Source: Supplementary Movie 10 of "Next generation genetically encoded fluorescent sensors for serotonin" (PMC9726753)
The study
The authors build genetically encoded serotonin (5-HT) sensors by replacing the third intracellular loop of the human 5-HT1A receptor with circularly permuted GFP, and test them in HEK cells, brain slices and mice.

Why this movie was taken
It belongs to the measurement of sensor kinetics. A HEK 293T cell expressing the original sensor (green, in the membrane) was patch-clamped and an outside-out membrane patch was pulled off on a glass pipette. The patch sits in front of a piezo-driven double-barrelled pipette that switches between solutions without and with 100 µM 5-HT in under a millisecond. There is a single application, said to be indicated in the movie; applications typically lasted 1 s. Single panel, epifluorescence, green only; the patch is the bright object in the centre. Acquired at 91 frames per second, stated to play in real time (5 s); the file has fewer frames than that and many repeat. No clock is visible in the first and last frames. Scale bar 5 µm.

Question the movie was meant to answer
Does the sensor's fluorescence in the patch change when 5-HT is rapidly applied and removed, and if so how and how quickly?

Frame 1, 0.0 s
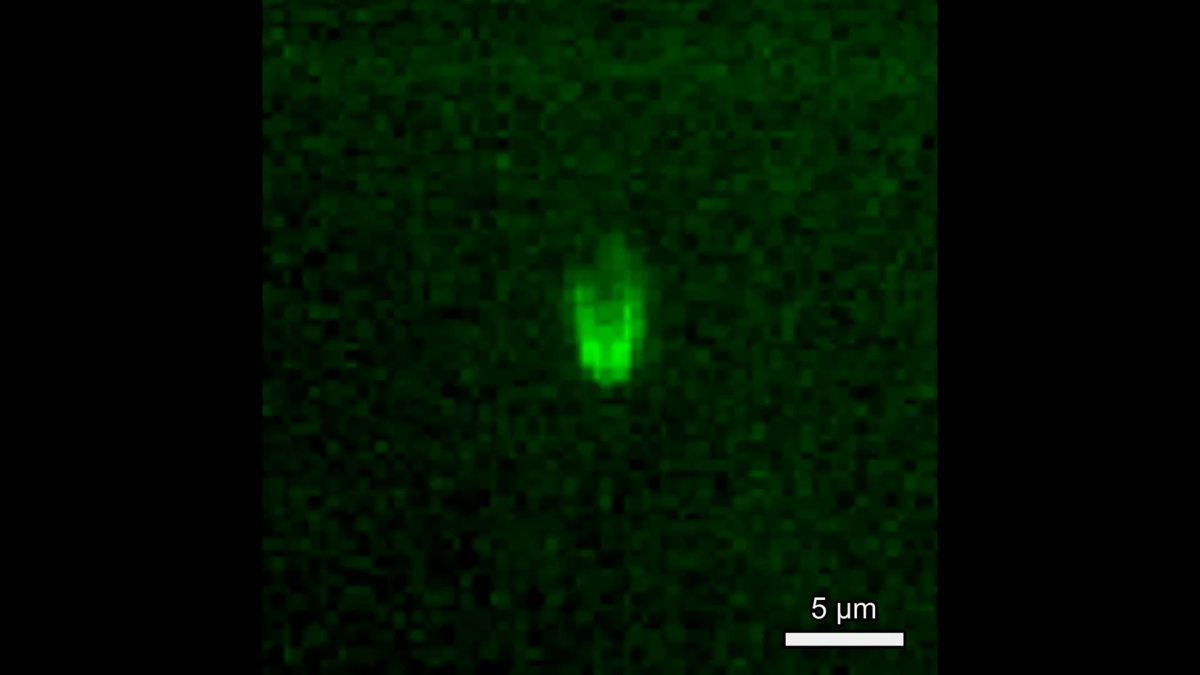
The membrane patch is probably at rest, bathed in serotonin-free solution, with its sensors unbound and already fluorescing; no application is marked yet. Each sensor is a human 5-HT1A receptor whose third intracellular loop, the segment that normally helps engage G proteins, has been replaced by circularly permuted GFP. In an outside-out patch, the serotonin pocket faces the bath and the GFP faces the pipette lumen. As in other GPCR sensors, binding should shift the transmembrane helices, strain the GFP and alter the chromophore's surroundings, changing its brightness without any need for downstream signalling.

The membrane forms a bright cup about 3 µm wide and 6 µm long, strongest at its closed end and along its sides, with a dimmer interior. This fits sensor held in membrane that caps the pipette tip and probably extends up the inner glass, where serotonin might arrive more slowly or not at all. The clear baseline signal means that the sensor is not dark without ligand, so a fall or a rise could be detected.

Because the piezo exchanges solution in under a millisecond, diffusion around a whole cell should no longer limit the response. At 100 µM, binding should be fast and near saturating, so the onset would mainly report the conformational change and the recovery would report unbinding and relaxation.

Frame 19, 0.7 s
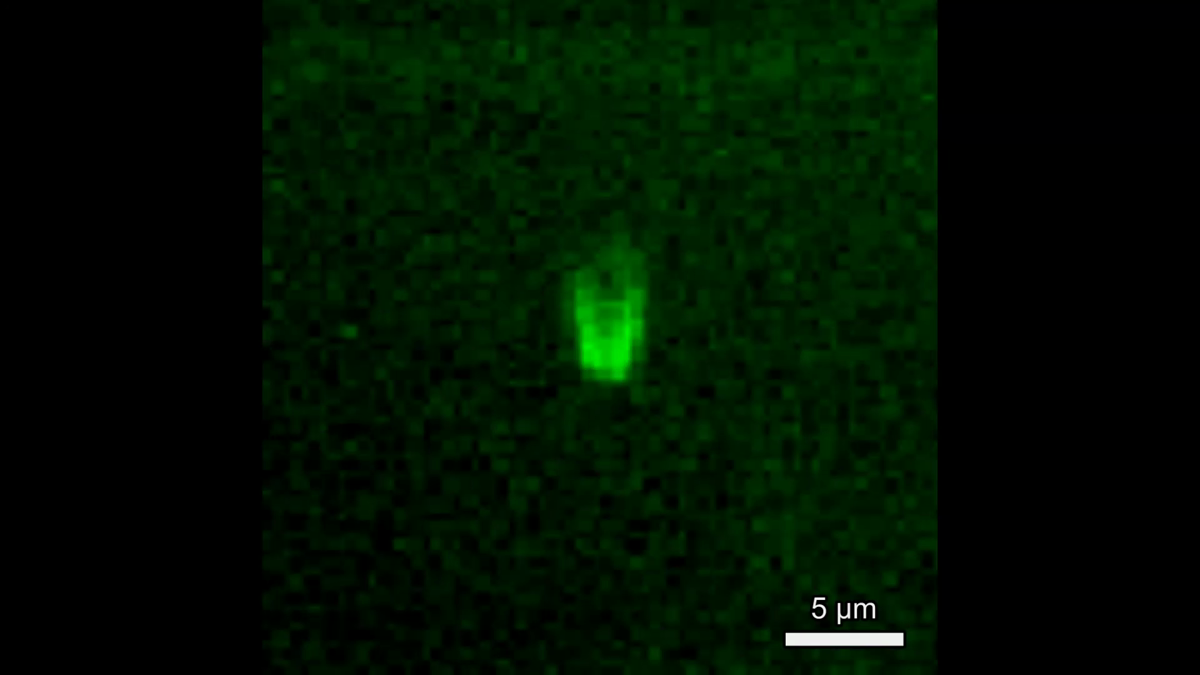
The sensors appear to remain in their resting, serotonin-free state: over 0.7 s the patch keeps the same brightness and cup shape, and no application is marked. The small differences within the cup come and go from frame to frame, as expected from photon noise at about 11 ms per exposure, so they are not evidence of binding.

The steady signal is informative in two ways. The membrane has not visibly ruptured or slid along the glass, so a later change in brightness would be easier to attribute to the sensor than to movement. There is also no obvious loss of fluorescence, so any bleaching of the GFP chromophore is too slow to see by eye on this timescale. Many sensors are probably averaged in this small patch, which would hide individual fluctuations and leave a flat baseline against which a synchronous response to serotonin should stand out.

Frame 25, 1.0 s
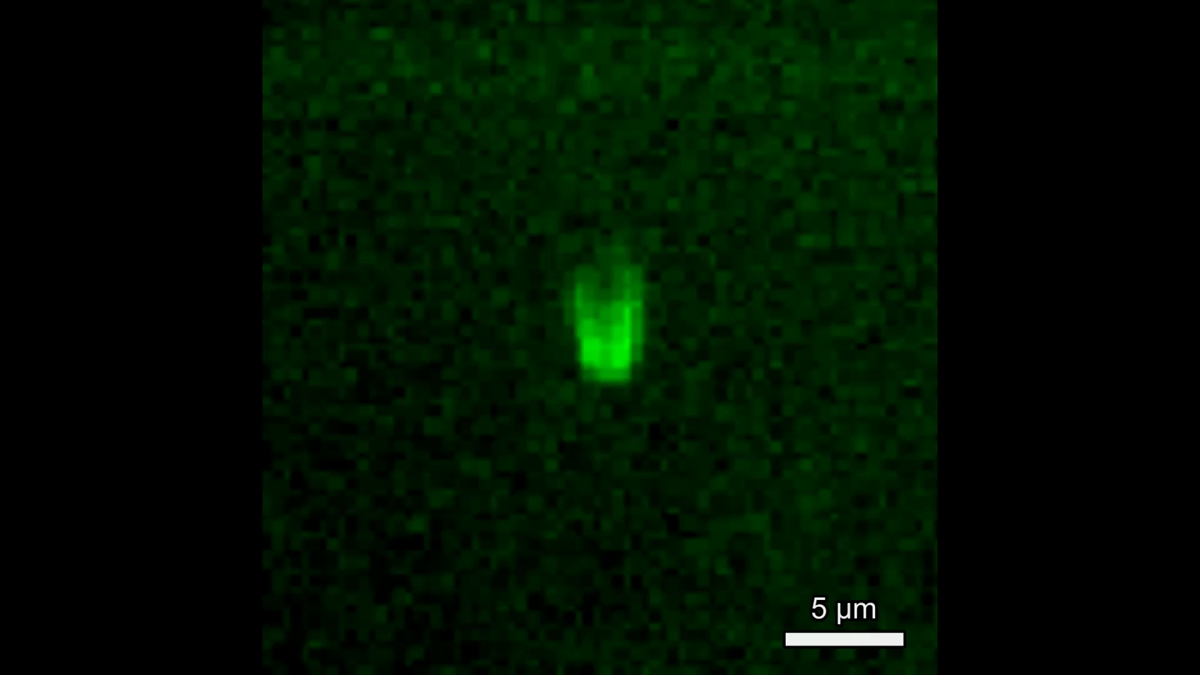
The sensors still show no response to serotonin: at 1.0 s the patch has the same outline and, within frame-to-frame flicker, the same brightness as at 0.7 s, with no application marked. The slight regrouping of bright spots near the closed end is no larger than that flicker, so it does not show receptors binding ligand or moving within the membrane.

The receptor-GFP population is therefore most likely still unbound. A steady average does not mean that the individual proteins are still, because GPCRs are known to sample several conformations without agonist. With no serotonin to bias that balance, the average would stay flat, as it does here. Because the file repeats frames, the eventual onset can be timed only coarsely from this movie, and a conformational change lasting a few milliseconds would look like a single step.

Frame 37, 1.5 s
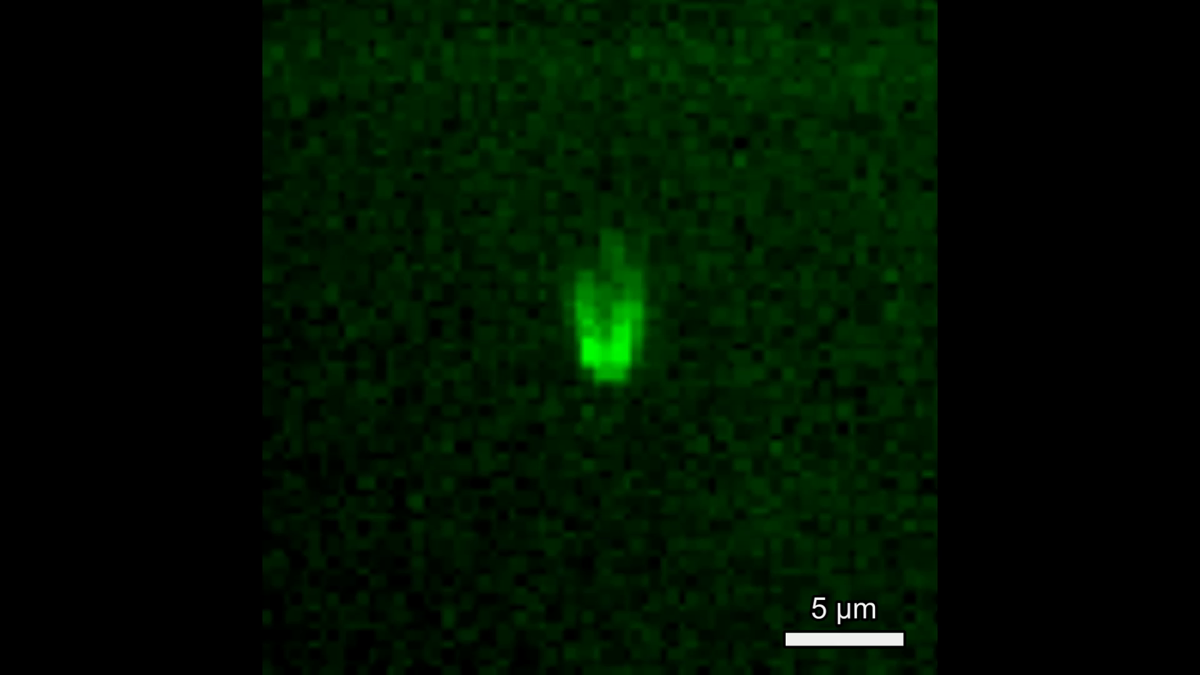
The sensors still show no response: through 1.5 s the patch keeps its brightness and its place on the pipette, and no application is marked. The closed end looks slightly narrower in some frames and the faint membrane toward the open end comes and goes, but neither change persists from frame to frame, so neither is evidence of serotonin binding or of the membrane creeping up the glass.

This longer baseline suggests that serotonin has not yet reached the patch. Native 5-HT1A receptors bind serotonin with nanomolar affinity, so if this sensor keeps even a weakened version of that pocket, 100 µM should occupy most exposed sites well within half a second. An unresponsive sensor or shielded membrane would look the same so far; only the marked application can separate these possibilities. The baseline also shows no clear downward drift, so a sudden fall later would be hard to blame on bleaching.

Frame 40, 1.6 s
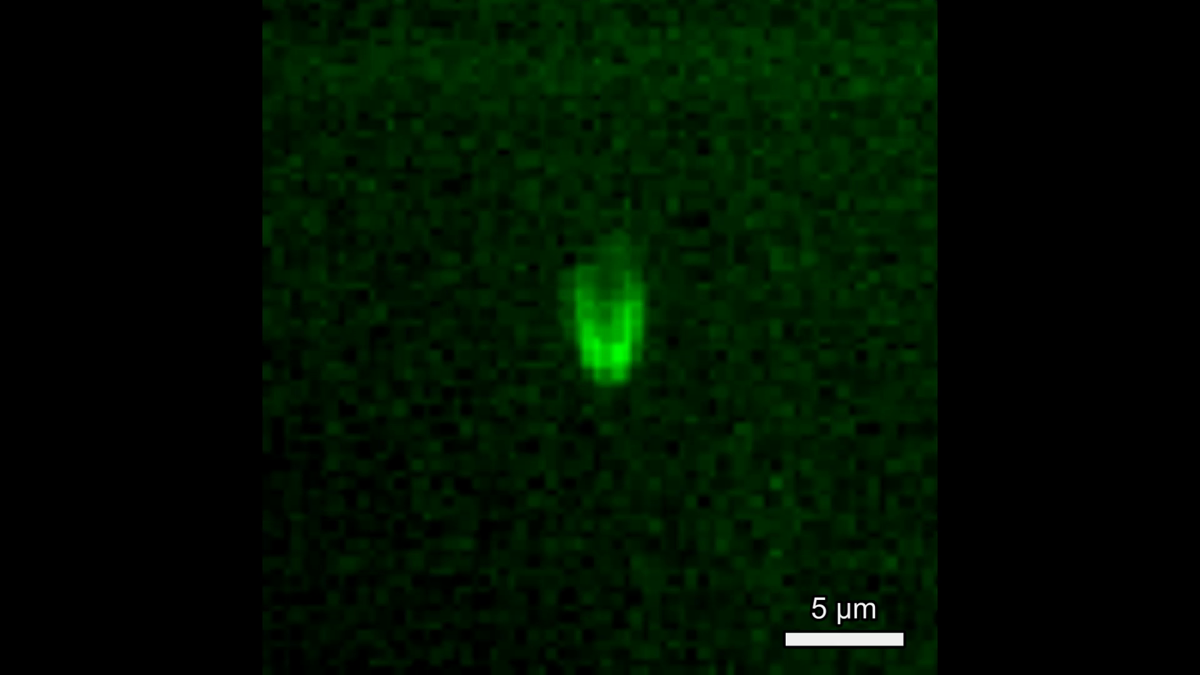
The sensors have probably not yet met serotonin: between 1.5 and 1.6 s the patch keeps its cup shape and position, and no application is marked. The brightest membrane at the closed end looks slightly dimmer and more patchy, but the side walls hold their signal and the difference is no larger than earlier flicker, so I would not read it as the start of a response.

The closed end is still the place to watch, since membrane facing the bath should meet the new solution before any membrane lining the glass. If serotonin had arrived at 100 µM, binding would probably be nearly complete within milliseconds, and the conformational change would be expected to alter the GFP across the exposed membrane together and to persist while ligand remained. A slight, uneven dip in one frame does not meet that test.

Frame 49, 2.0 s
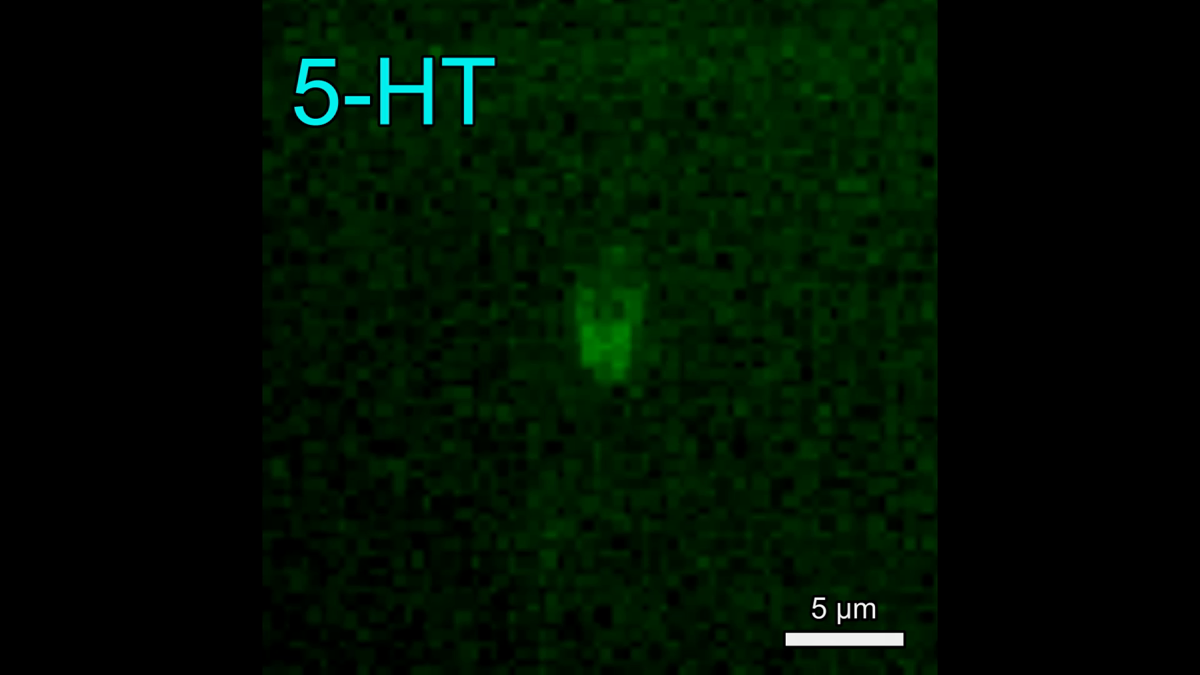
Serotonin has now reached the patch, and the sensors respond by dimming: the membrane is still at full baseline brightness at 1.9 s, but by 2.0 s, with 5-HT marked, it has lost roughly half its signal or more by eye. Binding probably shifts the receptor helices and pulls on the inserted GFP, perhaps exposing its chromophore to solvent or favouring its protonated, dimmer form; the movie cannot tell which.

The cup keeps its outline and position and the surroundings barely change, so patch loss or defocus is unlikely, and the drop is too abrupt for the bleaching seen so far. Recovery on washout would be the stronger test. The side walls dim along with the closed end, so my earlier idea that membrane along the glass might be shielded now looks weaker. The remaining glow suggests that bound sensors still fluoresce, or that some did not bind. Repeated frames limit the timing to about 0.1–0.2 s, an upper bound on the onset.

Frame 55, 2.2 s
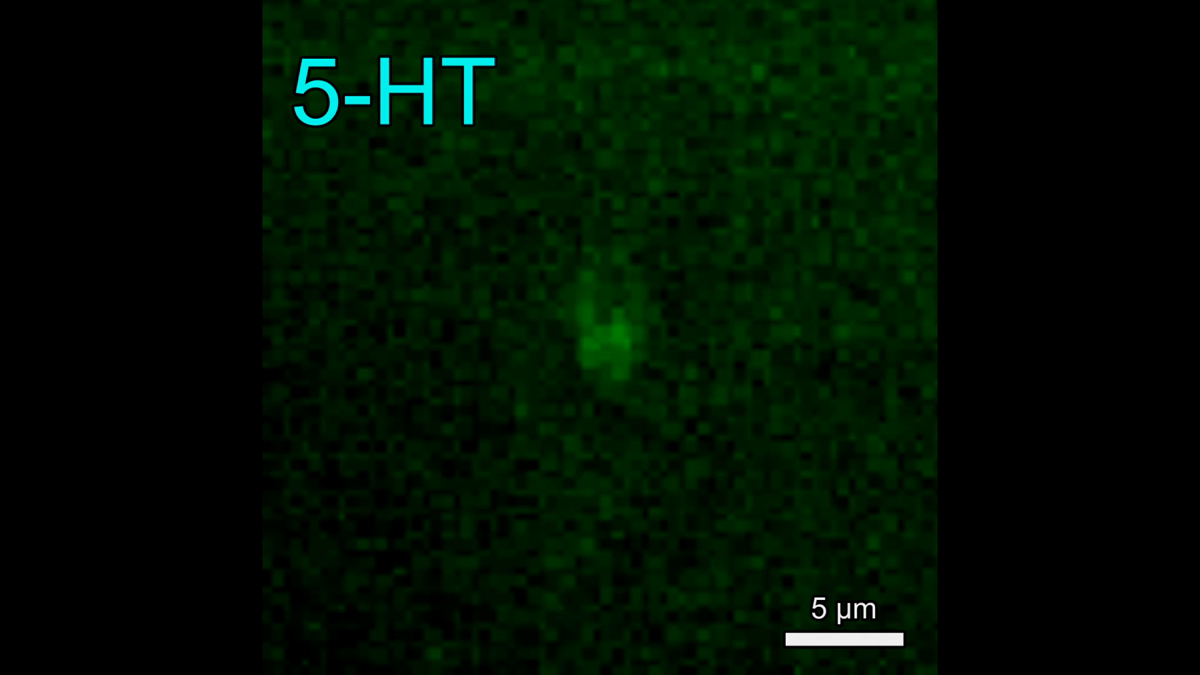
The sensors finish their fall into the dim, serotonin-bound state and then stop: the patch drops from a little under half of its baseline signal at 2.0 s to about a third at 2.1 s, and keeps that level at 2.2 s while 5-HT stays marked. The second, smaller step exceeds the flicker, so the image at 2.0 s probably caught the population before all its receptors had bound serotonin and changed shape. A single fast process would give this pattern; a separate slower conformational step is not needed.

The closed end and the side walls fall to nearly the same fraction at the same time. Serotonin therefore reaches membrane along the glass about as promptly as membrane facing the bath, as far as this image rate can show, which further weakens the idea of shielded membrane. The walls look nearly lost because they started dimmer, but they still carry about a third of their signal.

The signal does not rebound in these 0.2 s, so the population shows no visible desensitisation, as expected if ligand keeps the pockets occupied. Receptor internalisation, which takes minutes in intact cells, is far too slow to explain the fall. Only washout can show whether the dimming reverses.

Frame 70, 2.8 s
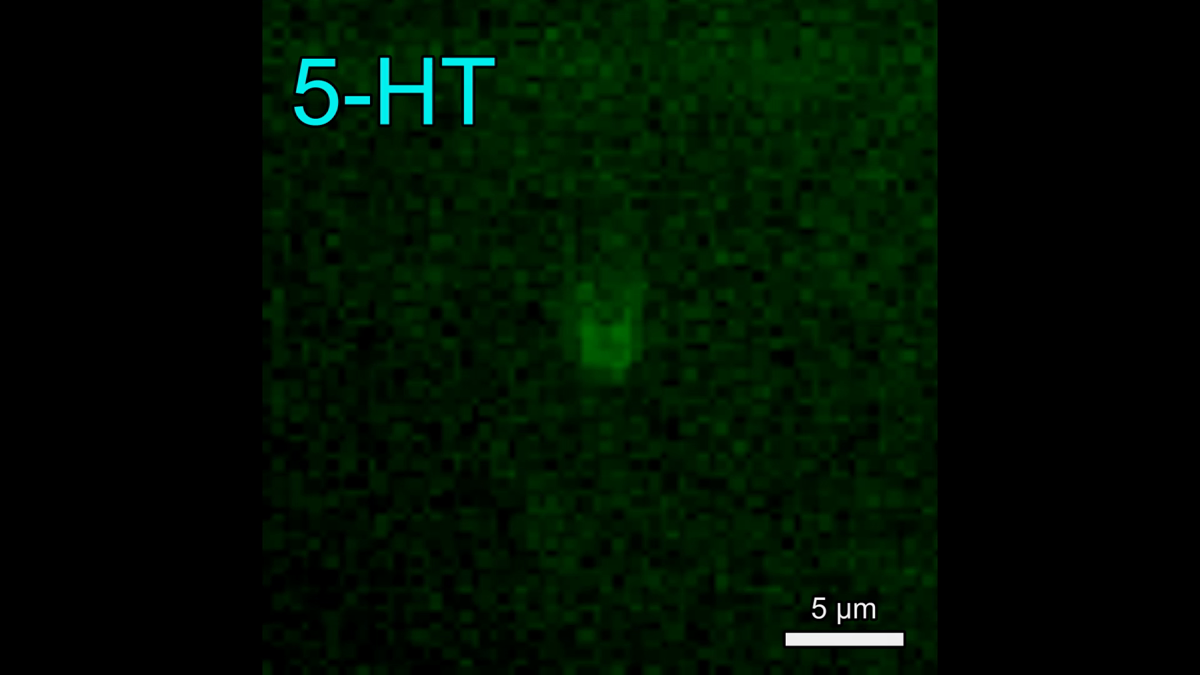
The sensors hold a steady, dim plateau while 5-HT stays marked: from 2.2 to 2.8 s the patch stays at about a third of its baseline signal, with no sustained fall or recovery. The closed end and the side walls keep about the same fraction, and the changing visibility of the faint walls is flicker.

A fast drop, complete by 2.1 s, followed by a flat level fits a population that has reached its new balance of conformations. Individual receptors may still release serotonin, but at 100 µM an emptied pocket should refill quickly, keeping the average dim. Continued bleaching would have kept pulling the signal down, so the plateau argues further against it. The remaining glow is therefore unlikely to come from sensors still slowly responding. It more likely comes from bound sensors that still fluoresce, or from a fraction that cannot respond; the movie cannot separate these.

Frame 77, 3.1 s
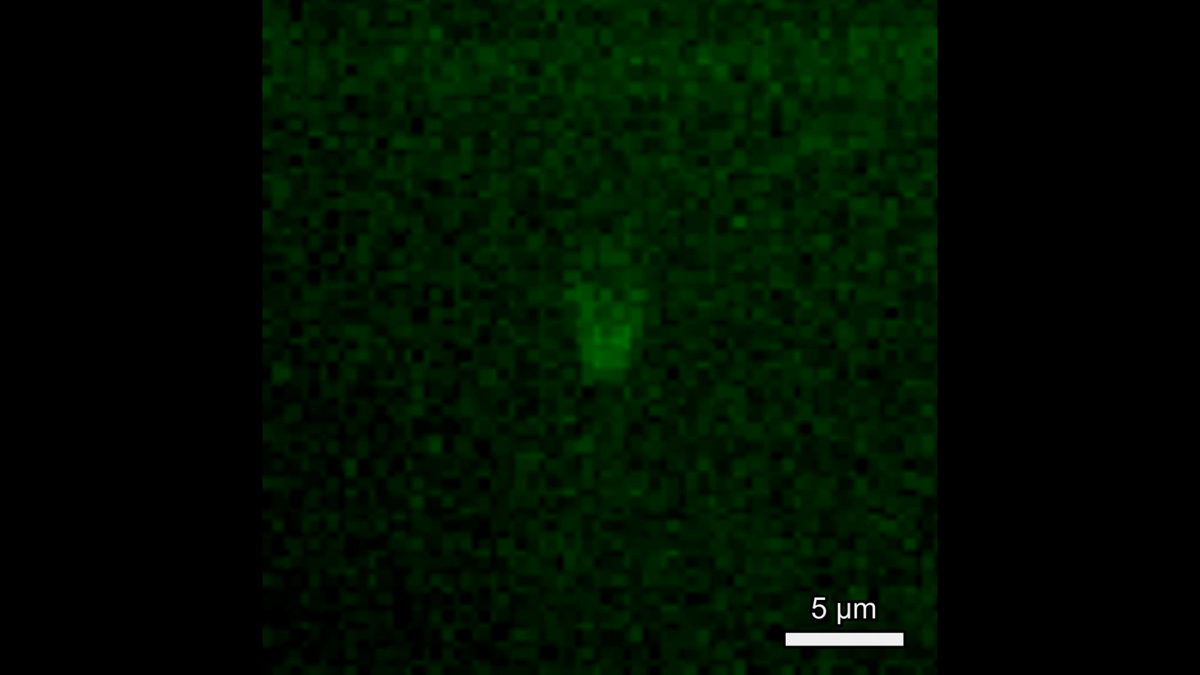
The serotonin supply has just been switched off, but the sensors still look ligand-bound. The 5-HT mark disappears between 3.0 and 3.1 s, about 1.1 s after it appeared, and the patch keeps its dim plateau with no rise toward baseline. The unmarked image looks like a repeat of the last marked exposure, so it cannot show that recovery lags behind solution exchange.

Onset and recovery should be limited by different steps. High serotonin drives binding, whereas washout cannot speed unbinding: each receptor must release its ligand and its helices must relax before the GFP regains its bright state. With free ligand gone, emptied pockets should no longer refill. If affinity is high, release is probably slow, so recovery may be much slower than the drop. A gradual rise from here would show that the dimming is reversible; a persistently dim patch would leave slow unbinding, trapped serotonin or lost sensor signal as possibilities.

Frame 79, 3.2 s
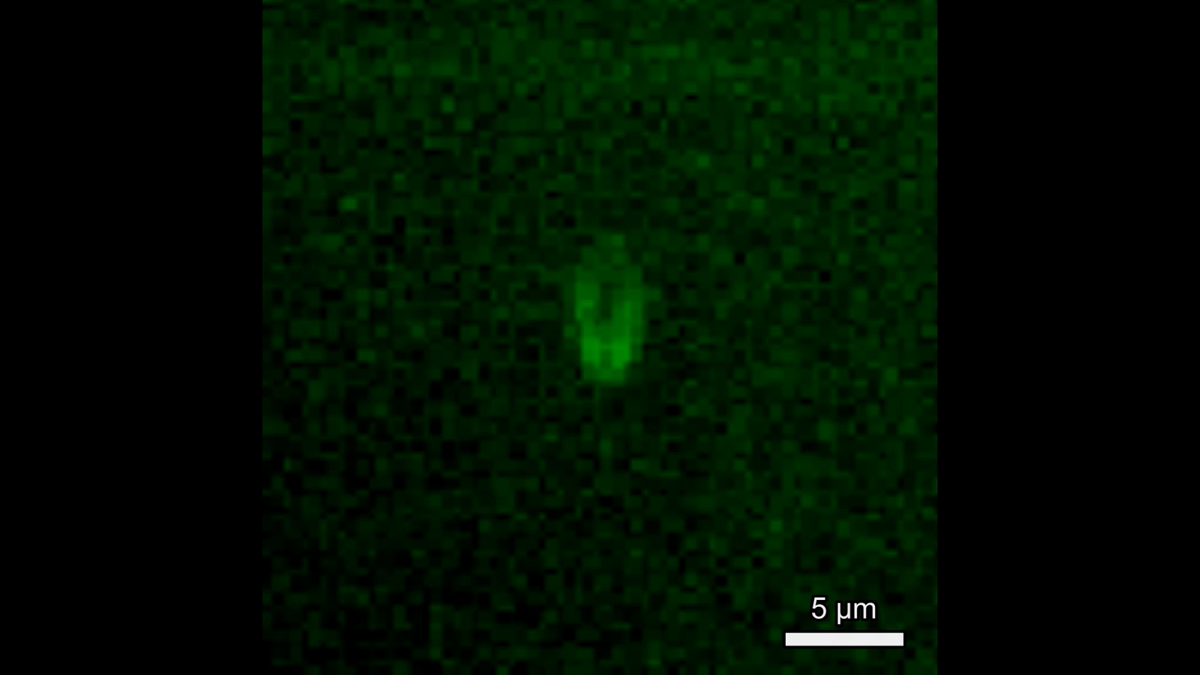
The sensors begin to regain their bright state after washout, so the dimming is at least partly reversible. Between 3.1 and 3.2 s the patch rises from about a third to about half of its baseline signal, with the closed end and both side walls brightening together and the hollow cup reappearing in the same place. This is several times larger than the plateau flicker, though later frames must show that it lasts.

Serotonin is probably leaving the pockets without being replaced, letting the helices relax and the GFP chromophore return to its brighter environment. Recovery by the same membrane argues strongly against bleaching or patch loss as the main cause of the drop.

Only about a quarter of the lost signal has come back in this first new image, whereas the first image after serotonin arrived already showed more than four fifths of the drop. That points to a slower return, as expected if each receptor must release its ligand. Because images are about 0.12 s apart, it is uncertain exactly how much time the sensors have had in each case, so one image cannot settle it.

